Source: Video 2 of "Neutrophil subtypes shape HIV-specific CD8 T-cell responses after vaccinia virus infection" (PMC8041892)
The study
The authors infect mice intraperitoneally with NYVAC-C Δ3, an attenuated vaccinia vector carrying HIV antigens and lacking three viral genes (A52R, B15R, K7R). They compare two neutrophil subtypes, Nα and Nβ, and ask how each relates to CD8 T-cell responses.

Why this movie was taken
It is one of a pair, one per subtype, showing neutrophils in the spleen of living, anaesthetised C57BL/6J mice by multiphoton intravital microscopy, 4 to 5 h after infection. GFP+ neutrophils purified from bone marrow of UBC-GFP mice were injected intravenously. Cells were assigned to a subtype by mean volume (Nα below 1000 µm³, Nβ above 1500 µm³); this movie is labelled Nβ. Green objects are neutrophils, apparently computer-reconstructed surfaces; yellow lines appear to be their tracks, already drawn at full length in the first frame. The faint blue background is not explained. Single panel; Z stacks every 30 s; printed clock 0:00:00 to 0:51:13 (h:min:s). Scale bar 50 µm.

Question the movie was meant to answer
How do neutrophils of this subtype behave in the spleen over this period: do they move, how far, how fast and along what kind of path?

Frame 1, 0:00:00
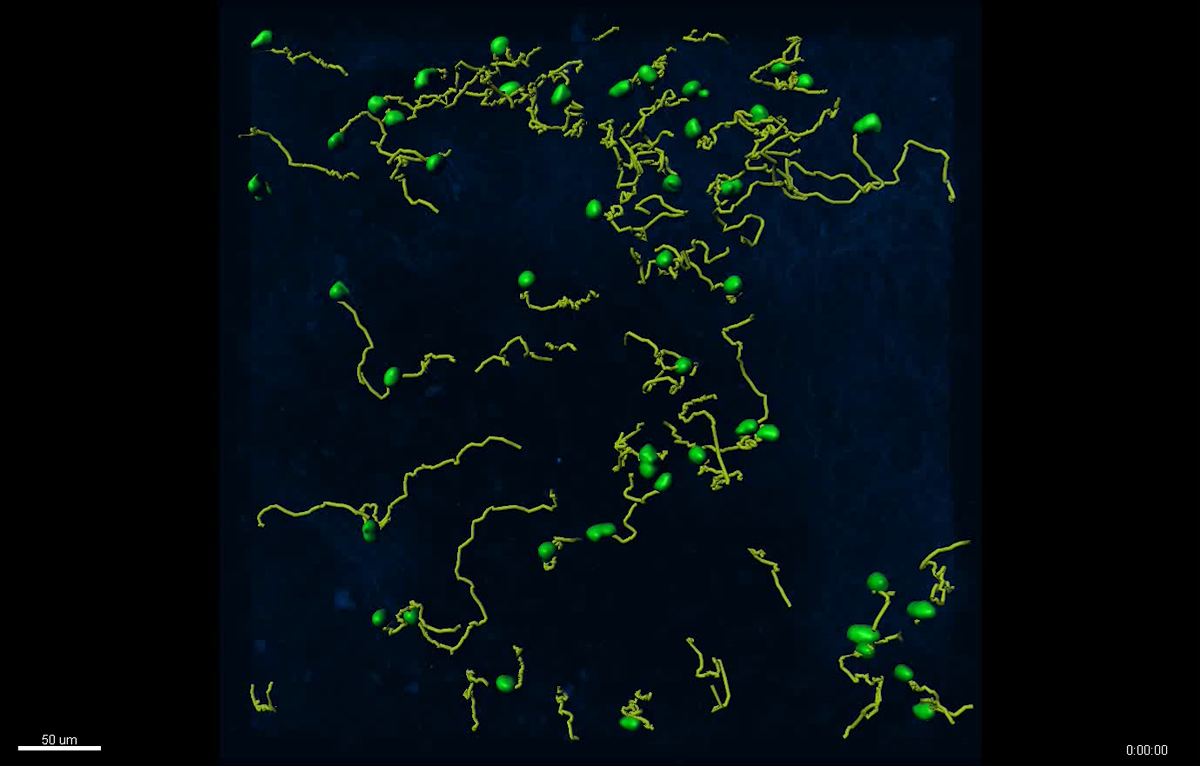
Neutrophils transferred into the bloodstream have reached the spleen of a mouse infected 4 to 5 h earlier with an attenuated vaccinia vector. Only donor bone-marrow cells carry GFP, so the host's own neutrophils, T cells, macrophages, stroma and vessels are present but unseen. Donor cells classed as Nα are hidden too: the paired Nα movie shows the same field with the same background, sorted by volume. In other work, splenic neutrophils reside largely in the red pulp and, after systemic E. coli challenge, speed up and gather in the marginal zone (PMC8089477). They crawl by actin-driven protrusion and rear contraction, steered by chemoattractants, adhesion and tissue structure. The movie asks how the larger subtype, Nβ, patrols this tissue.

At time zero, roughly 45 Nβ neutrophils lie unevenly through the tissue, dense in some areas and nearly absent from others. That patchiness may reflect splenic compartments, but nothing here marks them. Most cells are rounded or modestly elongated, about 10 to 18 µm long, though the reconstructed surfaces smooth away fine protrusions and some pairs touch.

One frame cannot show motion, but the pre-drawn tracks preview it: some cells will cover well over 100 µm of path along fairly persistent curves, while others will knot within a few cell lengths. The tracks share no obvious direction, hinting at individual searching rather than collective recruitment to one focus.

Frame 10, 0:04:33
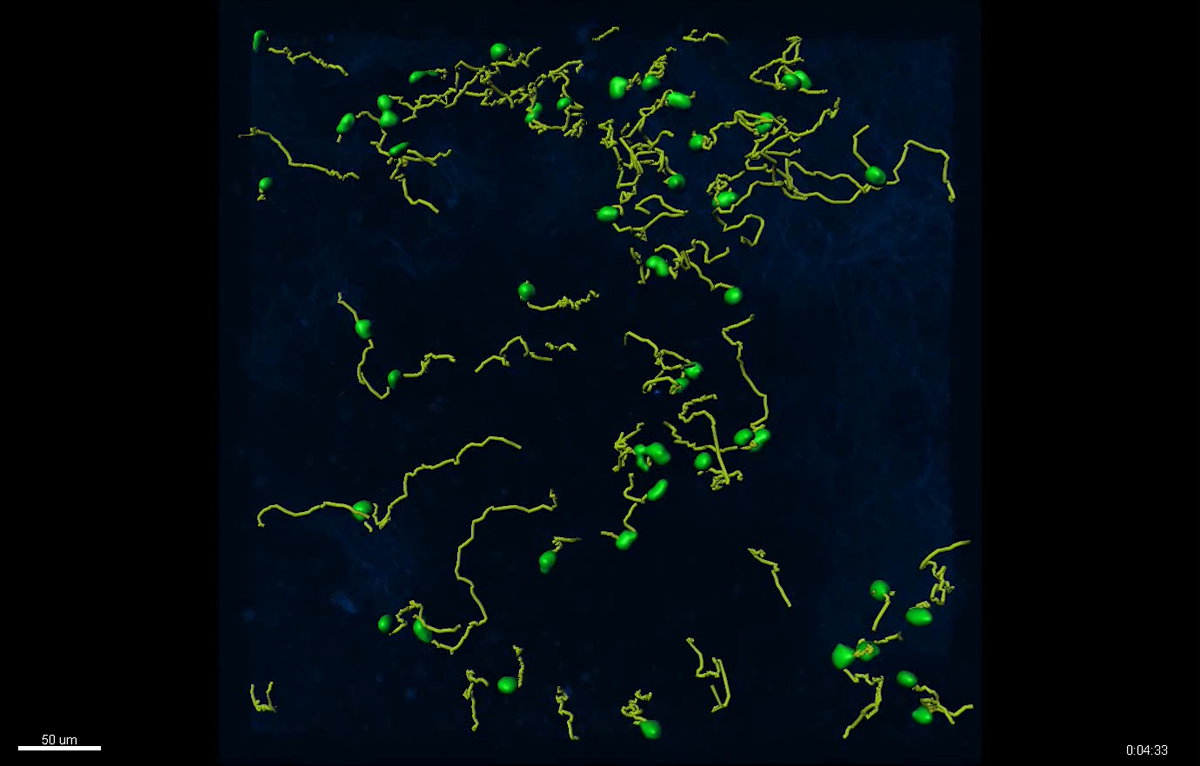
The Nβ neutrophils are already migrating, each at its own pace, as expected of cells crawling through tissue on local cues rather than being carried by blood flow. Near the upper right edge of the group, one cell turns a bend and covers roughly 35 to 40 µm of path, about 8 µm/min. Another, in the sparse area to the left, stays put for about two minutes, then sets off and travels some 25 µm at a similar or higher speed. Such stop-and-go probably reflects switching between adhesion or local probing and polarised, actin-driven crawling.

Many others shift less than a cell length, including a touching pair that stays together; slight tissue drift could account for the smallest shifts. Where one surface becomes two near the centre, a cell may have entered the volume or separated from its neighbour; division is unlikely in mature neutrophils. Movers head in different directions, so no shared target is evident yet.

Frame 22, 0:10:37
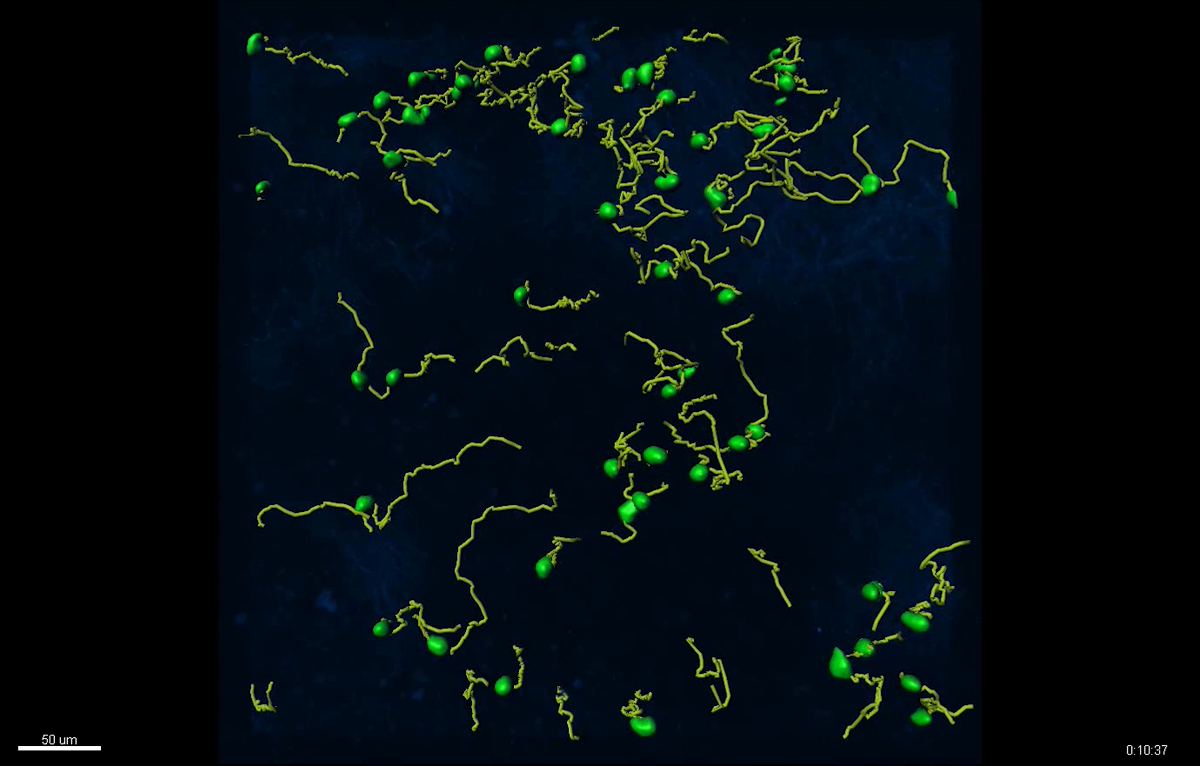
The Nβ neutrophils keep splitting into a crawling minority and a larger group that stays nearly in place, and individual cells change pace. The left-hand starter continues for about 30 µm, now steadier at roughly 5 µm/min, while its neighbour holds position. The cell that rounded the bend at upper right has nearly stopped, consistent with switching between polarised crawling and adhesion or probing.

Contacts form and break. Below the centre, two neutrophils about 35 µm apart converge until their surfaces touch. Just above, a touching pair gradually separates as one partner crawls about 20 µm away and the other stays. Local attractants such as LTB4 can draw neutrophils together in other tissues, but chance meetings along shared tissue paths would look the same.

A neutrophil also appears at the right edge, probably having crawled into the volume. Many slow cells share a shift of 3–4 µm in one direction, which favours tissue drift over migration for them.

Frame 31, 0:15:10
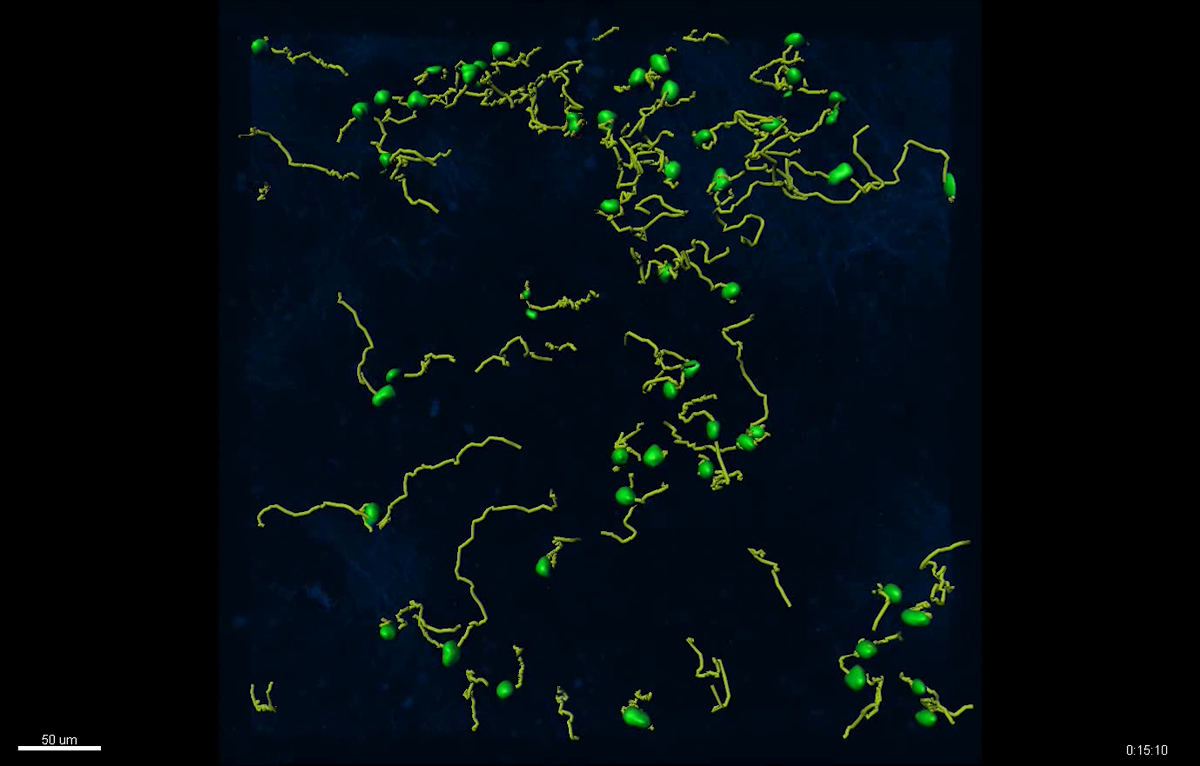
The Nβ neutrophils go on alternating between pauses and crawling, and one restart shows a shape change. The cell at upper right that had nearly stopped stays rounded at first, then stretches to about 20 µm and moves off, some 20 µm toward the dense group. Elongation along the travel path fits renewed front–rear polarity, with actin pushing the front and myosin drawing up the rear, though the surface rendering hides the protrusions.

Below the centre, a newly detected neutrophil lingers for about 30 s, stretches thin along its path and covers about 30 µm in one minute, then almost stops. At roughly 30 µm/min, this is the fastest run so far, if all three positions belong to one cell, as the drawn track assumes. The left-hand starter travels about 17 µm and comes alongside its stationary neighbour, possibly attracted to it or just sharing its route.

The pair that converged earlier now appears as one surface; one cell may have left the volume, or the reconstruction may have merged them. Most others barely move, and the runs still lack a common direction.

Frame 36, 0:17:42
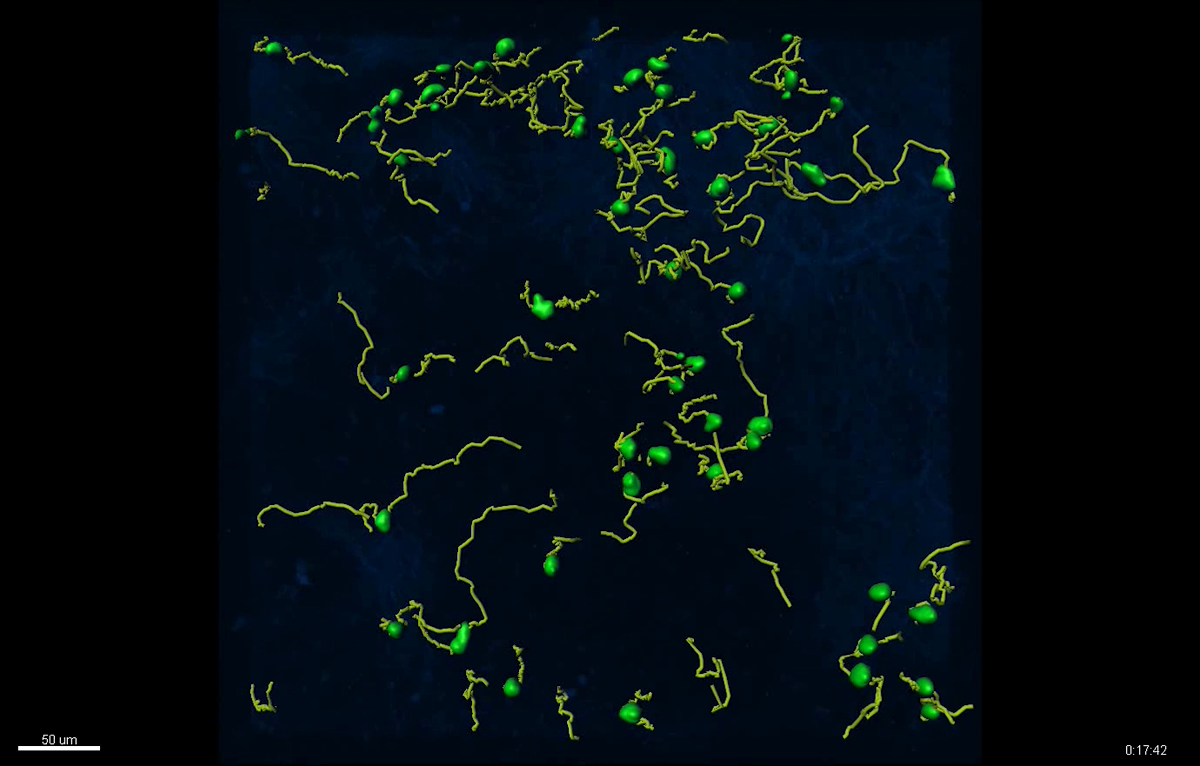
The Nβ neutrophils mostly hold position in this interval, with exchange at the edges of the imaged volume and one clear continuing run. The upper-right crawler advances about 17 µm (about 7 µm/min), fastest at first. It rounds up briefly and then lengthens again, suggesting repeated cycles of protrusion and rear contraction. Slow cells again share a shift of about 4 µm, opposite to its path, so drift does not explain this run.

The left-hand starter touches its neighbour and then vanishes as a separate surface. The remaining surface is small, which favours exit through depth over a merged reconstruction. Near the centre, two small pieces become one large lobed body, probably a single neutrophil coming further into view. A small surface appears at the left edge, and the cell already present at the right edge nearly doubles in area, probably as more of it enters the volume. Such partial capture matters because subtype was assigned by volume.

Near the lower left, a neutrophil elongates and shifts about 10 µm, perhaps repolarising for a run.

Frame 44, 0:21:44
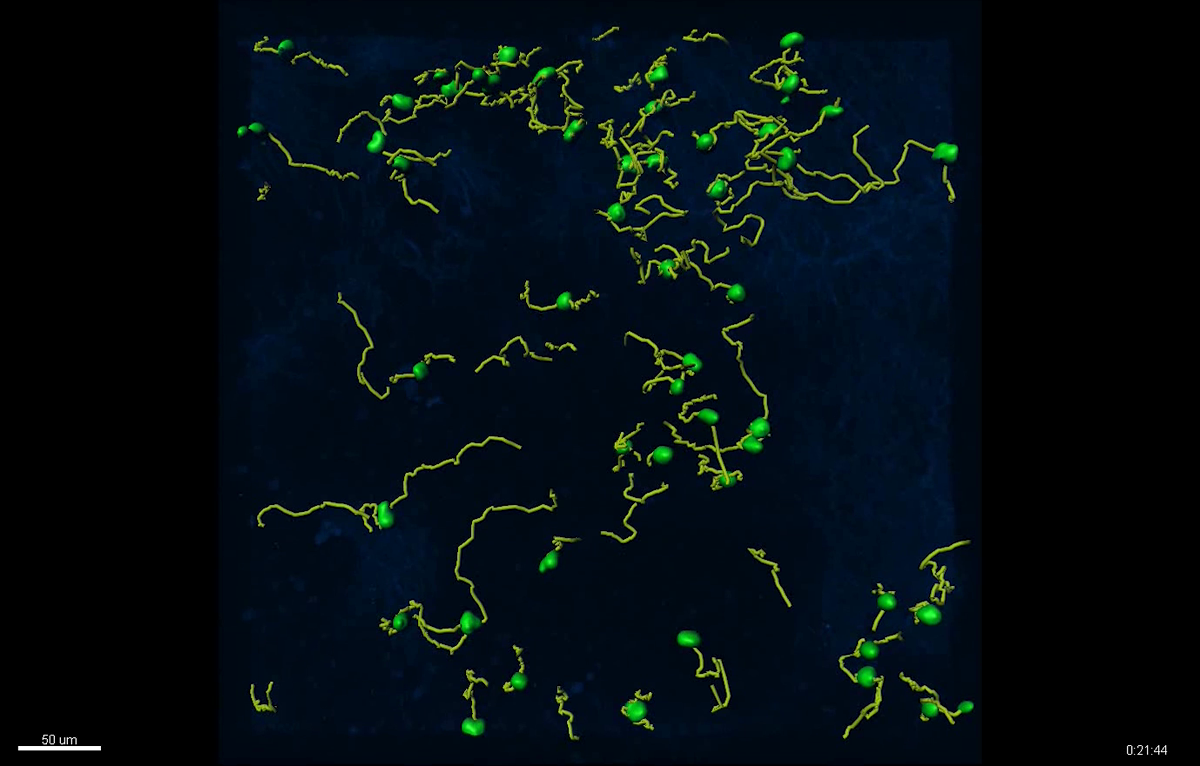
The Nβ neutrophils continue with short steps and reorientation; no cell makes a long run in these four minutes. The upper-right crawler advances only about 18 µm, slowing to 4–5 µm/min, and becomes rounder. The neutrophil at the right edge moves about 15 µm, first elongated along its path and then broadening sideways at the end, perhaps as it shifts its actin-rich front to turn.

Near the centre, the lobed body stretches, shifts about 12 µm, then rounds into one compact cell. That coordinated movement supports a single neutrophil changing shape, although part of the size loss could be movement out of the imaged depth. The lower-left cell that seemed to be repolarising takes a step of about 12 µm and rounds up, so no sustained run followed.

Below the centre, one neutrophil shrinks and disappears, while two others appear and enlarge near the bottom. Exit and entry through the volume's boundaries probably explain both. A touching pair stays together, compatible with adhesion but not proof of it.

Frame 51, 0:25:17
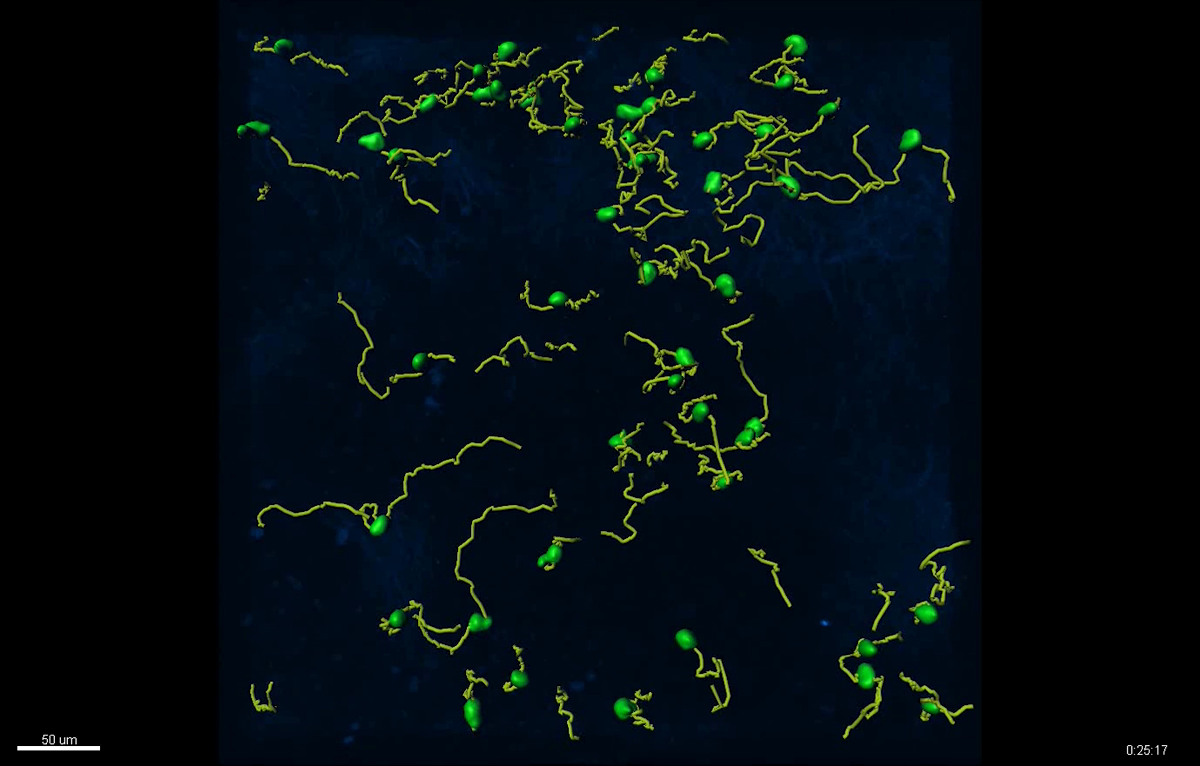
The Nβ neutrophils remain mostly confined, but two crawlers turn. The cell at the right edge completes the turn its sideways broadening hinted at. It holds for about a minute and a half, elongates along the new direction, and crawls roughly 20 µm before becoming compact again. Pausing, lengthening and then advancing supports rebuilding a protrusive front and contractile rear along a new axis, although chemoattractant steering and a tissue path would look alike.

The upper-right crawler, now in the dense group, also changes course: it elongates nearly at right angles to its earlier path and travels about 17 µm, mostly after the first minute, against the small shared shift of slow cells. Another just below this group moves about 13 µm as its surface enlarges, perhaps spreading or coming further into the imaged depth.

At lower right, a long-resting neutrophil suddenly moves about 20 µm in one minute, shrinking as it goes, and vanishes beside a neighbour, so it probably crawled out through depth. A compact neutrophil near the centre also vanishes abruptly, while an elongated cell appears near the top. The touching pair below the centre stays together, which favours a sustained contact without revealing its purpose.

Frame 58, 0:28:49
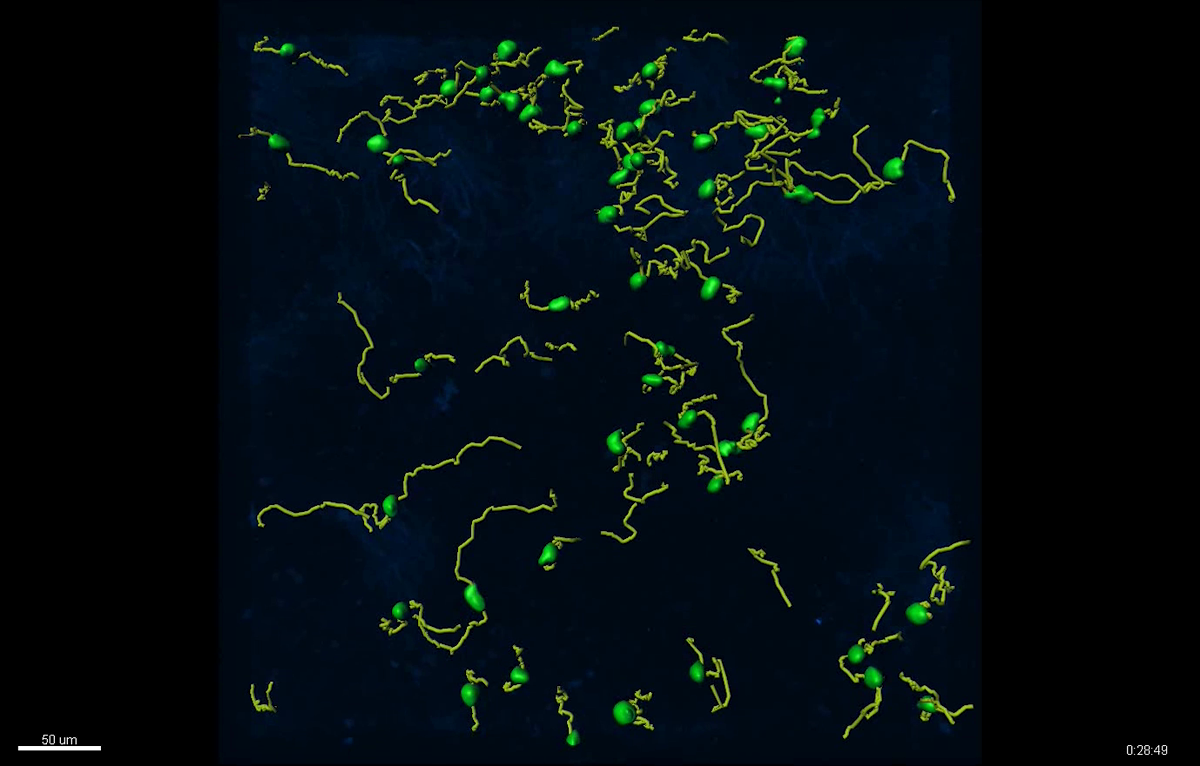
Several Nβ neutrophils switch from holding to crawling here, including long-stationary ones, so confinement is at least partly a reversible state rather than a fixed property. At the left, a neutrophil that has wandered within about 20 µm of one spot since the start now advances about 14 µm onto a new path, becoming a left-hand crawler. The small cell above it, which remained after the left-hand starter vanished, still shifts less than 5 µm.

Lower down, a rounded neutrophil stretches and advances about 15 µm, suggesting renewed front–rear polarity. The right-edge cell covers another 20 µm along its new direction, supporting a true turn. Near the bottom, one cell makes most of a roughly 20 µm move in the first minute, then nearly stops.

The touching pair below the centre separates late, as one partner crawls about 12 µm while the other barely moves. Their contact was therefore long but reversible, through weak adhesion or simple crowding. Departures still point in different directions, giving no sign of a shared target.

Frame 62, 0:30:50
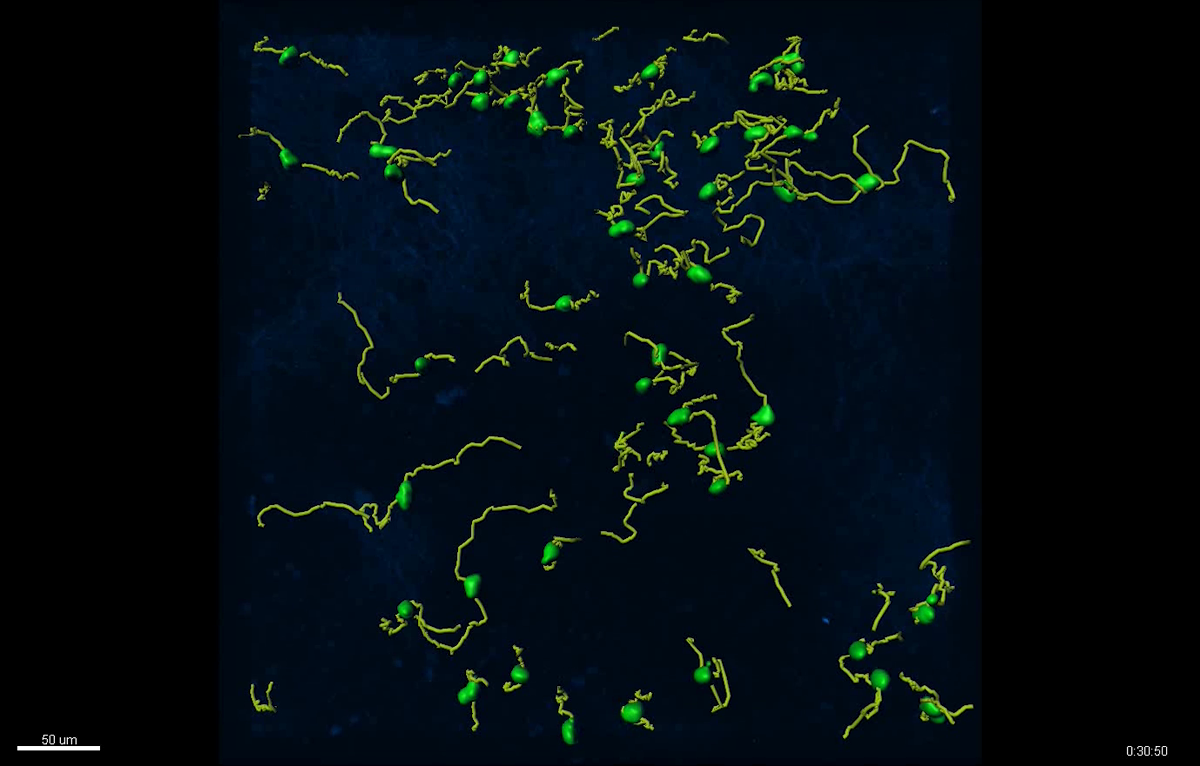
Several Nβ neutrophils crawl and change shape together here, while most stay put. The right-edge cell stretches along its path, then advances about 17 µm (8 µm/min) and becomes compact again. Slow cells share a shift of only about 1 µm, so this is active crawling, and it brings the cell to the route used earlier by the upper-right crawler. That suggests a common tissue corridor, though projected paths could overlap at different depths.

Nearby, another neutrophil draws out into a thin-waisted body over about a minute, heading toward the dense group, and ends as a large and a small surface. The small one may be its trailing rear, joined by a neck too thin to reconstruct, or a second cell. The left-hand crawler lengthens late and moves about 10 µm, continuing its restart.

In the crowded upper centre, several touching surfaces vanish in the last 30 s, as does a compact cell farther down. Such simultaneous loss fits a depth shift or failed reconstruction better than coordinated departure.

